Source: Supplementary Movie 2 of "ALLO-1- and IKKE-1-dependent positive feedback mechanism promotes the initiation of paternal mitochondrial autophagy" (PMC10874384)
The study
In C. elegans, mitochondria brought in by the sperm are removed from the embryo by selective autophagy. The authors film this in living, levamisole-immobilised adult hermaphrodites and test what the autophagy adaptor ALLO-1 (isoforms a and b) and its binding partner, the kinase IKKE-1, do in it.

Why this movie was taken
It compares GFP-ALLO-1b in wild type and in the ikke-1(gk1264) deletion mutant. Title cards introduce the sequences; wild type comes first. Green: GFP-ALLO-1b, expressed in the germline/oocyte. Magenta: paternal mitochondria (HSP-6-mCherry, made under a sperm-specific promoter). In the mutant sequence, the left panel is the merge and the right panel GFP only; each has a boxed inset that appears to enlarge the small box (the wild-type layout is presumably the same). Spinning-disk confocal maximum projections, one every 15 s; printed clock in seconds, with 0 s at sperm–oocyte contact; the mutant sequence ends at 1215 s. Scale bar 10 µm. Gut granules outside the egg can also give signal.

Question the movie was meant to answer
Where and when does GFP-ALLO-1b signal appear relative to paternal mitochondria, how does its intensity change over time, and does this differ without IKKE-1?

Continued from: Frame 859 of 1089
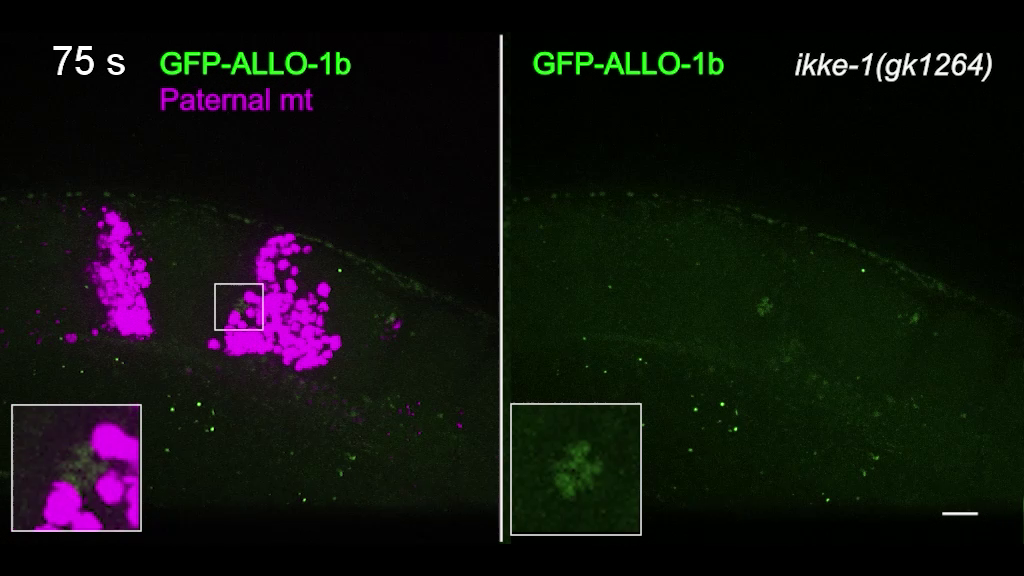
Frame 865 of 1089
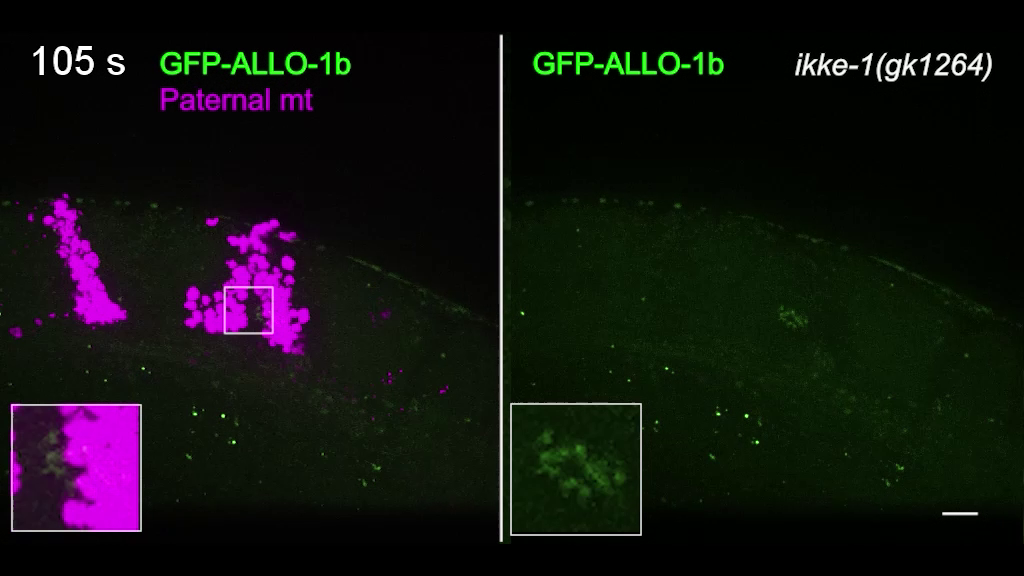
In the *ikke-1* mutant, the ALLO-1b cluster opens between 90 and 105 s from a compact clump into a looser, broken ring around a paler centre. That again fits cargo around the sperm nucleus, though rotation or a focus change could look similar. Its brightest parts gain little, but the signal covers so much more area that the total is up by roughly half over 75 s. Adaptor therefore still seems to be gathering without IKKE-1, and the peak is about four-fifths of wild type's at the same time, so no build-up defect can be called yet.

The cluster appears to leap through the sperm toward the uterus, but most of that is not travel. The sperm jump about 16 µm toward the ovary in the last step, while the cluster shifts only about 5 µm against the gut granules recorded with it. The jolting animal probably occupies different positions when the two labels are recorded, so neither egg advance nor mitochondrial overlap can be read here. The widening gap behind these sperm appears in the same jolt.

The older egg's GFP patch is no longer distinct, probably because it moved out of depth.

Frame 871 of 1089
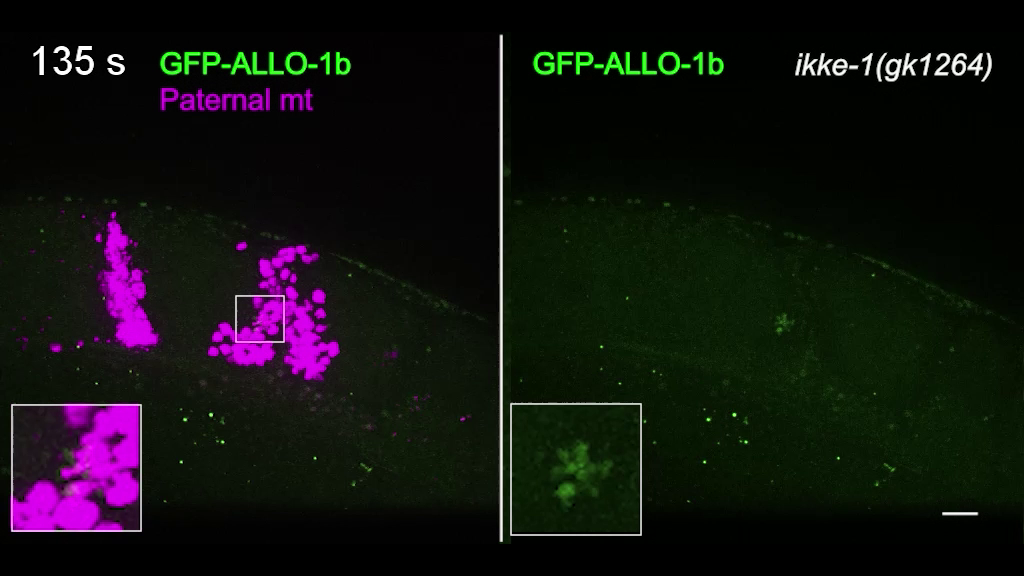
In the *ikke-1* mutant egg, ALLO-1b stays on its cargo and draws back into a compact, lumpy cluster as the broken ring closes, mostly by 120 s. The lumps are about a third brighter at 120 and 135 s, but over a smaller area and with no gain in total signal, so gathering or rotation of the cargo explains this without more adaptor. Wild type kept climbing over the same half minute: the mutant's peak is about 85% of wild type's at 120 s and 70% at 135 s. That is a first hint that growth is slowing without IKKE-1, too small to call from one animal of each genotype.

Mitochondrial overlap remains unresolved. At 120 s the cluster sits mostly in a gap between sperm, but at 135 s its edge meets small, irregular HSP-6-mCherry pieces, finer than whole sperm. These could be the delivered mitochondria, or the edge of an overlying sperm.

The cluster seems to slip back toward the ovary relative to the sperm at 120 s and then regain a little. Against the gut granules recorded with it, it moves by no more than a few micrometres per step, so the slip comes mainly from the whole animal jolting between the two recordings, not from the egg rocking.

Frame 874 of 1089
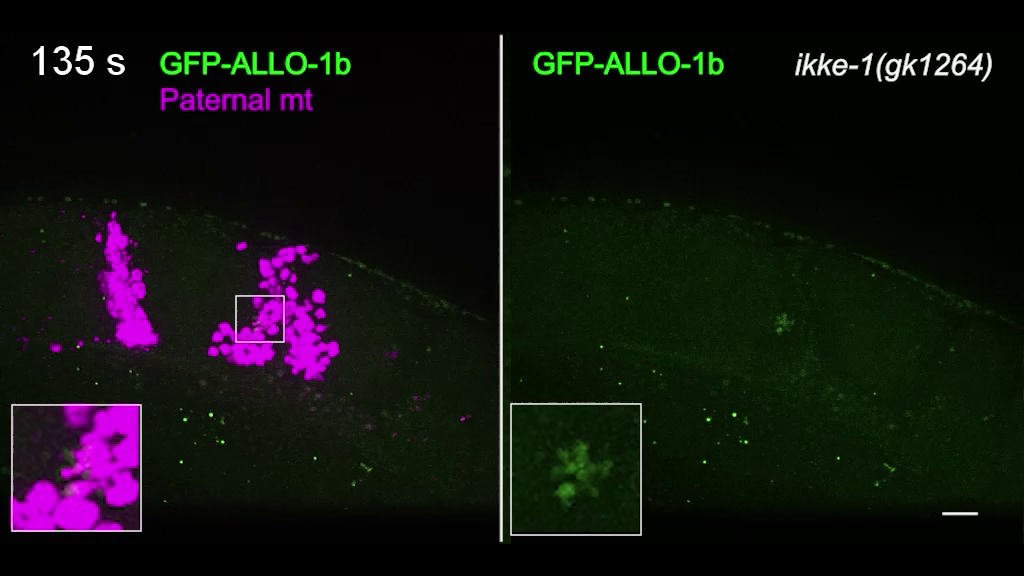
The *ikke-1* mutant egg has not had time to change: the clock still reads 135 s, and the ALLO-1b cluster, its lumps and the surrounding sperm are all as before. This is the same exposure held on screen, so it cannot count as evidence that adaptor build-up has stalled without IKKE-1, or that the cluster is stable.

The open questions therefore stand. ALLO-1b has reached its cargo without the kinase, but whether it goes on accumulating, as wild type did between 75 and 300 s, needs later exposures, as does its overlap with the small HSP-6-mCherry pieces at the cluster's edge.

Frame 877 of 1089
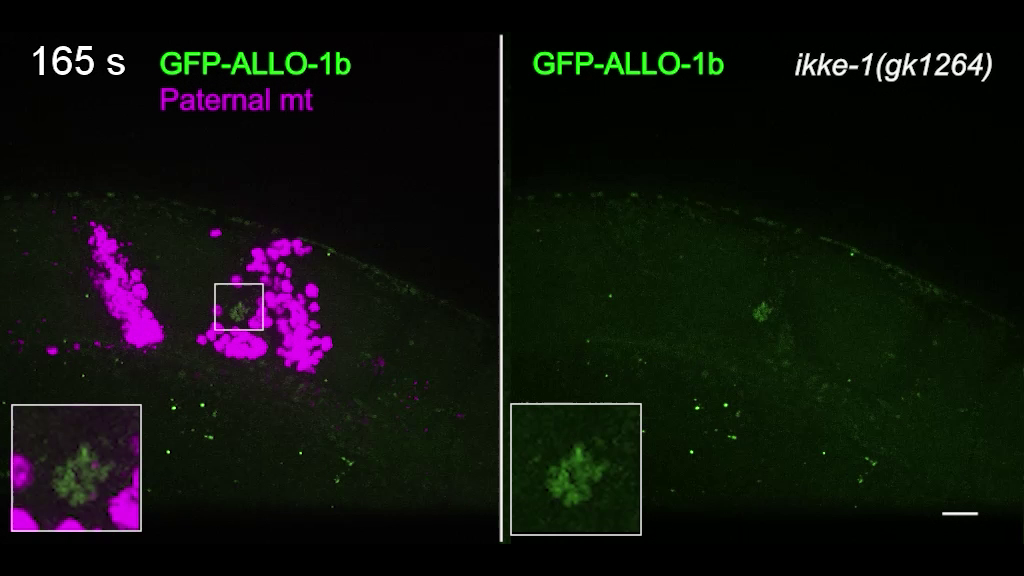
The *ikke-1* mutant egg keeps its ALLO-1b on one local piece of cargo, but shows little of the strong rise seen in wild type. The cluster sits among mCherry-rich sperm at 150 s and stands clear of them at 165 s, giving its least obstructed view so far: an open, granular clump, broader but no brighter at its peak than at 135 s. Wild type rose by about a fifth over the same half minute, leaving the mutant at little more than half its peak at 165 s. Weaker build-up without IKKE-1 is becoming more plausible, though later times must decide.

Almost no HSP-6-mCherry lies in the exposed cluster, apart from a faint speck. This says little about the cargo: the sperm jump 12 to 14 µm in each of these two steps, one way and then back, so the label on the delivered mitochondria was probably recorded out of register with the GFP. ALLO-1b on sperm membranous organelles cannot be excluded, but is not needed to explain the mismatch.

For the same reason, the cluster's shift away from the uterine-side sperm and the nearer trailing band at 165 s reflect whole-body movement at least as much as movement of the egg.

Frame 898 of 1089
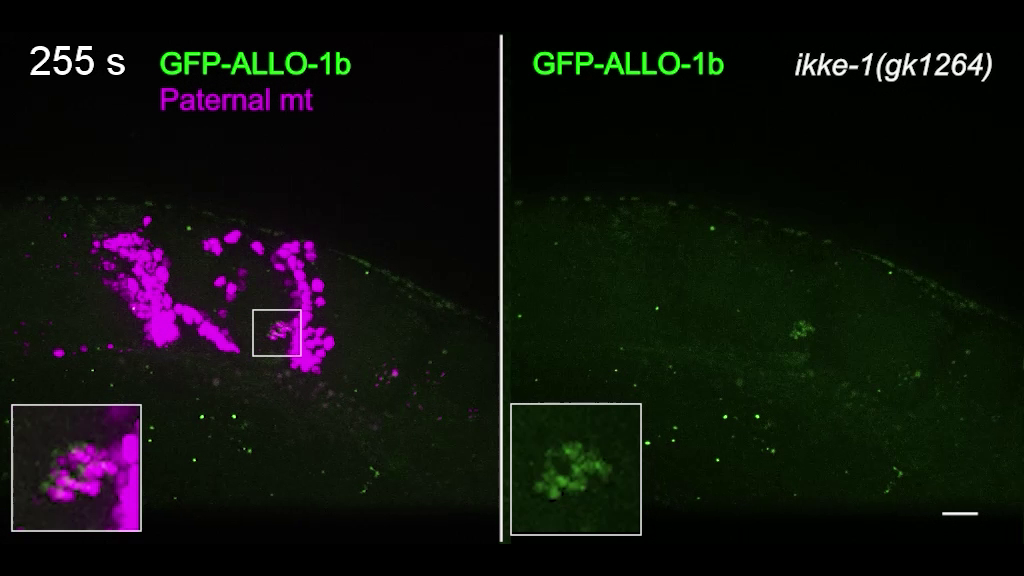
ALLO-1b in the *ikke-1* mutant is now clearly associated with paternal mitochondria, so the kinase is not needed to find this cargo. From about 195 s the animal stops jolting and the two labels can be compared directly. At first, large mCherry bodies crowd the cluster and could still include overlying sperm. By 255 s it sits just clear of the uterine-side sperm, as fine HSP-6-mCherry lumps interleaved with GFP and following its outline. GFP at the cluster's edges still allows some ALLO-1b on sperm membranous organelles.

The adaptor stays patchy, with a peak only slightly above that of 165 s and no further rise between 180 and 255 s. Wild type was about 1.8 times as bright at 180 s and too bright for the display by 225 s. A weak build-up without IKKE-1 is now the likelier reading, though depth could contribute.

Between 225 and 255 s, sperm near the cluster slide back into a strand reaching the trailing band while the cluster nears the uterine side. Both shifts occur with the animal still, so the egg is probably advancing through the spermatheca.

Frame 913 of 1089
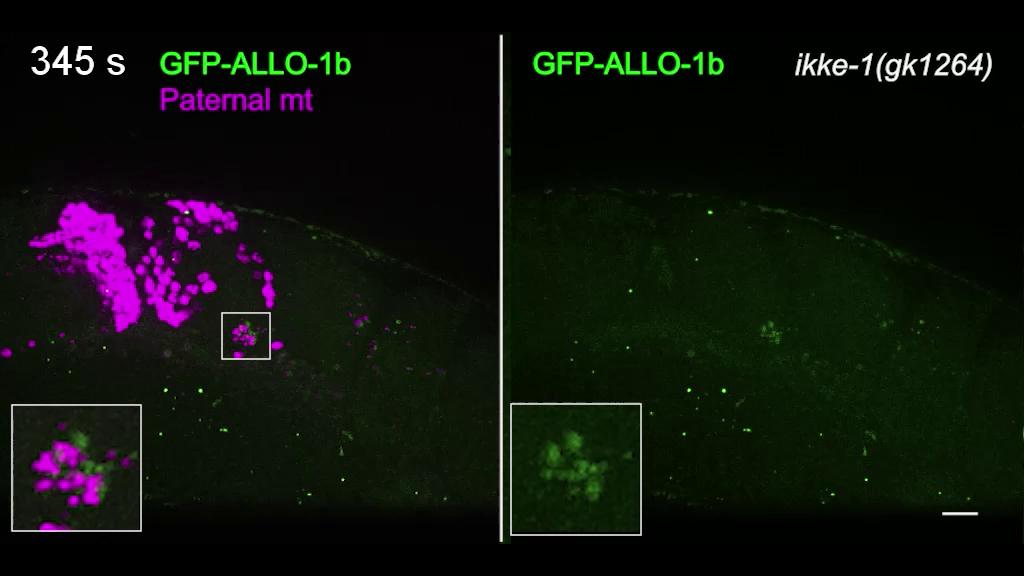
Without IKKE-1, ALLO-1b stays on the paternal mitochondria but does not build up as it did in wild type. Once the cluster stands clear of the sperm, from 300 s, it resolves into fine HSP-6-mCherry lumps, probably single mitochondria or small groups, with patchy GFP over and between them. Mitochondrial recruitment is therefore better supported, yet GFP stays about as dim as at 255 s, whereas wild type was strong by 300 s. The sharp mCherry lumps make loss of depth a weaker explanation. IKKE-1 probably promotes further adaptor assembly after arrival, though one animal of each genotype cannot exclude reporter differences. At 345 s some GFP lies beside the mCherry; the tissue shifts in that step, so movement between exposures may explain it.

The egg apparently resumes its advance: the strand of sperm disappears by 285 s, the cluster moves out ahead of most nearby sperm by 300 s, and those sperm then draw closer to the trailing band. They remain GFP-negative.

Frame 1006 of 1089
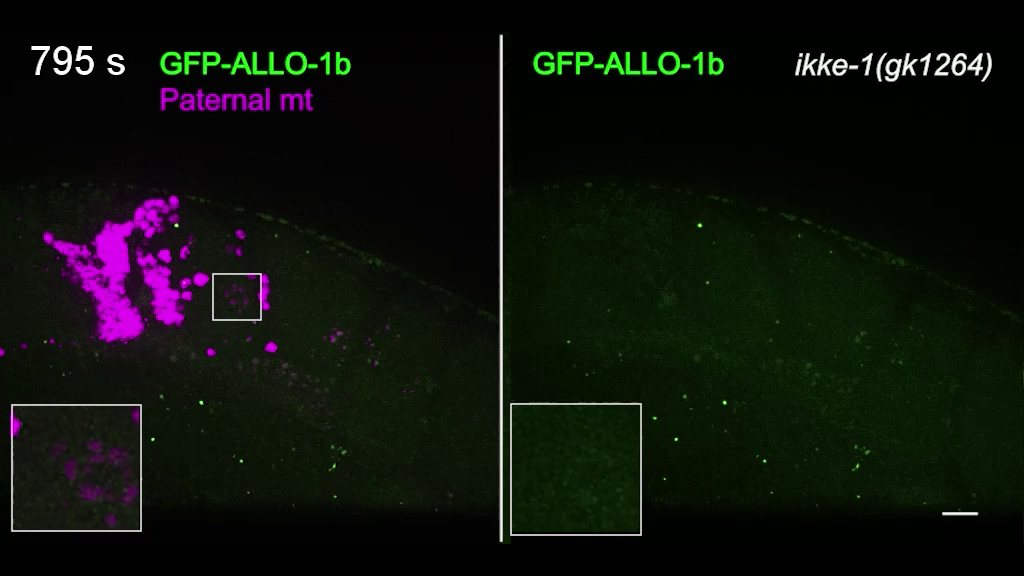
Without IKKE-1, ALLO-1b stays on the paternal mitochondria for more than ten minutes but still shows no wild-type-like build-up. It dims by about a third around 405 s, during renewed jolting of the whole animal, and from 585 to 630 s has returned to the level it reached at 180 s. At 570 and 645 s, HSP-6-mCherry is sharp and the cluster stands clear of sperm, yet GFP remains patchy over and beside the mitochondria. The animal is still by then and cargo visibility is good, so depth or misregistration is a weak explanation. IKKE-1 probably supports continued adaptor assembly after arrival.

The mitochondria form an elongated ring at 495 s and a rounder one around 630 to 645 s, again fitting an arrangement around the sperm nucleus. By 735 s GFP is undetectable, and mCherry is much dimmer although nearby sperm stay bright. The cargo has probably moved deeper, taking weak GFP below detection; adaptor release remains possible, but clearance cannot be inferred.

Most sperm have regrouped and, apart from whole-body jumps up to 540 s, hardly rearrange after 495 s, so the egg has probably passed into the uterus. The cluster still wanders by several micrometres, probably through cytoplasmic streaming or egg rotation.

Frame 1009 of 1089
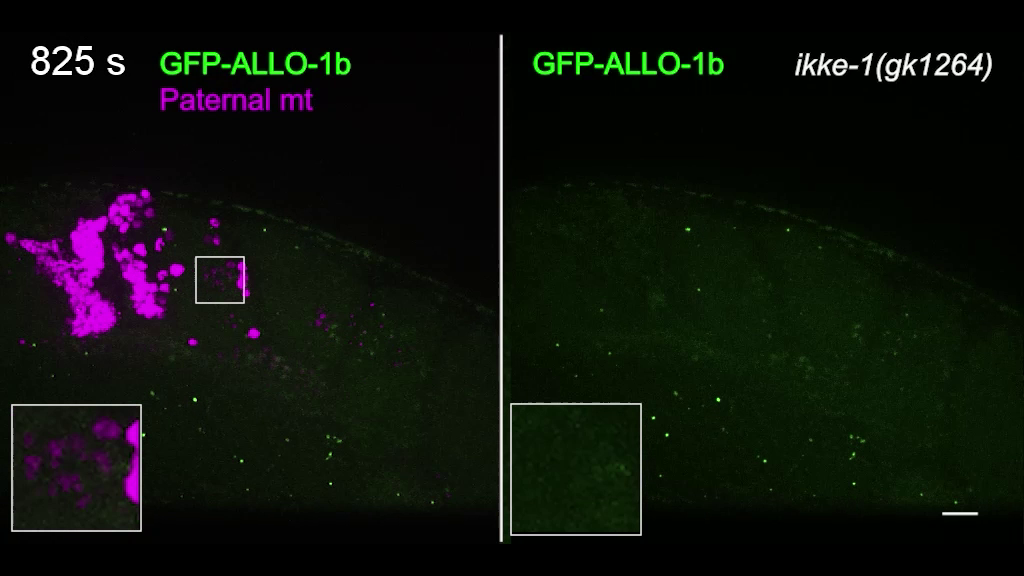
Without IKKE-1, the paternal mitochondria stay grouped in the egg, but no ALLO-1b stands out on them. From 795 to 825 s, fine, dim HSP-6-mCherry lumps remain visible while the matching GFP stays at the level of the surrounding cytoplasm. Wild type still carried bright ALLO-1b at 855 s, so the contrast fits poor adaptor build-up. This interval is weak evidence by itself, though: the mitochondria are still much dimmer than at 645 s, and greater depth could hide weak GFP. Wild type's cluster also vanished for a while and came back. The interval cannot separate depth from adaptor release.

The mitochondria hold their loose ring until 810 s, then look more scattered as they shift roughly 2–3 µm toward nearby uterine-side sperm, which keep their own spacing. Cytoplasmic streaming or egg rotation probably moves them. The whole animal jolts in that last step, and the sperm appear to move toward the ovary further than the gut granules do. The two are recorded in different channels, so this mismatch is no evidence that the spermatheca itself is moving.

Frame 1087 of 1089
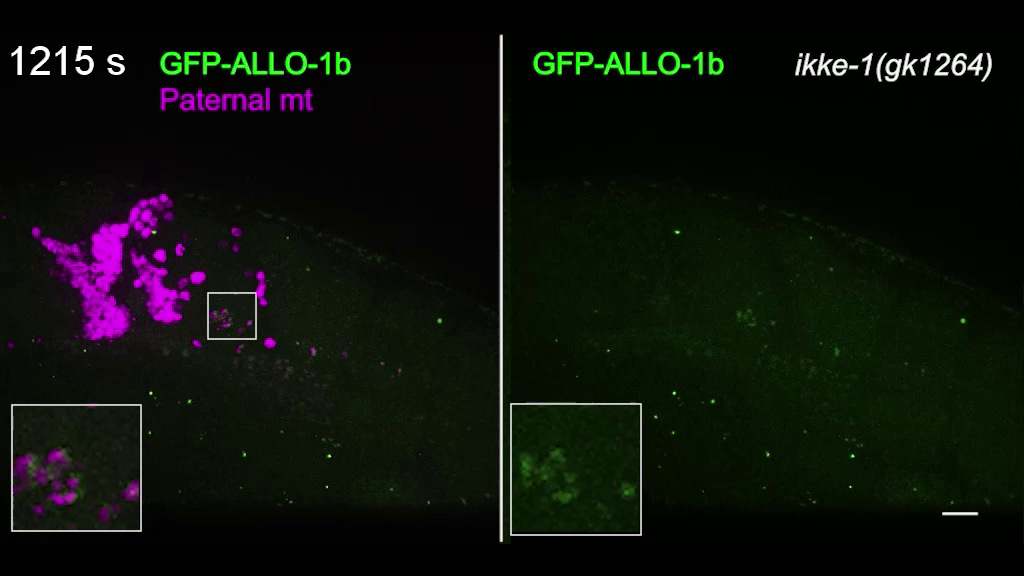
Without IKKE-1, ALLO-1b is still on the paternal mitochondria 20 minutes after sperm contact, but remains weak and patchy. GFP returns faintly at 885 s, is clearer at 945 s, is almost lost at 1080 s, and is back by 1215 s, each time roughly as HSP-6-mCherry brightens and dims. That shared change makes the disappearance from 735 to 825 s probably a depth effect, weakening the adaptor-release alternative I had left open.

Even when best seen, at 945 and 1215 s, the adaptor forms small patches between and beside mitochondria, well short of wild type's bright coat at 855 and 1080 s. IKKE-1 is therefore dispensable for timely arrival and retention, but probably needed for strong adaptor assembly, within the limits of one animal each.

The mitochondria stretch into short rows, re-form a ring by 1140 s, and wander toward the spermatheca and partly back while nearby sperm largely hold formation, fitting cytoplasmic streaming or egg rotation. They remain grouped, with no clearance visible.

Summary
The oocyte supplies the autophagy adaptor ALLO-1b, and the sperm brings in mitochondria marked by HSP-6-mCherry. In other work, ALLO-1 links this cargo to autophagosome membranes through LGG-1, which appears about 5–12 min after contact [PMC13276154], and its partner kinase IKKE-1 supports clearance. Before contact and at 0 s, ALLO-1b is weak and diffuse in both genotypes. By 30 s, a faint patch forms at the contact site in each egg, while neighbouring sperm stay GFP-negative, so the adaptor probably binds cargo newly exposed to egg cytoplasm.

For the first two minutes the two clusters brighten almost together. Wild type then keeps climbing and exceeds the display range from 225 s, whereas ikke-1(gk1264) levels off by about 180 s as a patchy cluster. Wild type fades and returns as the egg moves into the uterus, is bright at 855 and 1080 s, and is dimming at its last exposure, 1380 s. The mutant signal disappears around 735–825 s as mCherry also dims, probably with depth, then is visible again by 1215 s. Both mitochondrial groups persist; autophagosome formation and clearance are not shown.

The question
The movie answers this partly. ALLO-1b is not distinct at 15 s and is present at the contact site by 30 s in both genotypes (wild type by frame 316; mutant by 856). Clear association with paternal mitochondria is visible by about 180 s in wild type (between frames 316 and 451) and between 195 and 255 s in the mutant (frame 898); earlier in the mutant, jolting of the animal separates the two channels. The mutant peak is about 85% of wild type's at 120 s, a little over half at 165–180 s, and less than half from 225 s, a minimum difference because wild type is clipped (frames 451, 913). It stays weak even when its mitochondria are sharp (frames 913, 1006, 1087). IKKE-1 is therefore dispensable for timely arrival but probably promotes build-up. Supplementary Movie 1 adds another animal filmed for GFP-ALLO-1b, with arrival by 30 s and a bright, mitochondria-associated cluster within four minutes. One mutant animal, unknown display scaling and changing depth still prevent a firm conclusion.

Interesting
1. Recruitment may have two steps: an IKKE-1-independent start lasting about two minutes, then amplification that needs the kinase. The curves run close until 120 s and part afterwards, although GFP-IKKE-1 is itself at the contact site by 30 s in Supplementary Movie 1. The kinase may need time to act, or enough clustered adaptor. Confidence is moderate for the divergence, low for the mechanism. Measuring several animals with a kinase-dead IKKE-1 and equal imaging settings would test it.

2. The paternal mitochondria stay grouped for 20 minutes, often ring-like, while wandering several micrometres. In other work, mitochondria form a cloud around the sperm DNA, maternal ataxin-2 holds this cargo together, and microtubules drive the streaming that moves it [PMC11288632]. Whether the same holds here is a guess, but the grouping is clear in both genotypes, so it does not need IKKE-1. A sperm-chromatin label with ataxin-2 depletion would test whether scattered mitochondria still gather ALLO-1b.

3. ALLO-1b appears within 30 s and only on one sperm's contents. Membrane fusion may be the trigger, exposing a pre-existing signal to a ready-made adaptor pool. Confidence is moderate, as fusion is unseen. Imaging a fusion reporter, and sperm that cannot fuse with the oocyte, such as spe-45 mutants [PMC7900825], would test whether contact alone suffices.

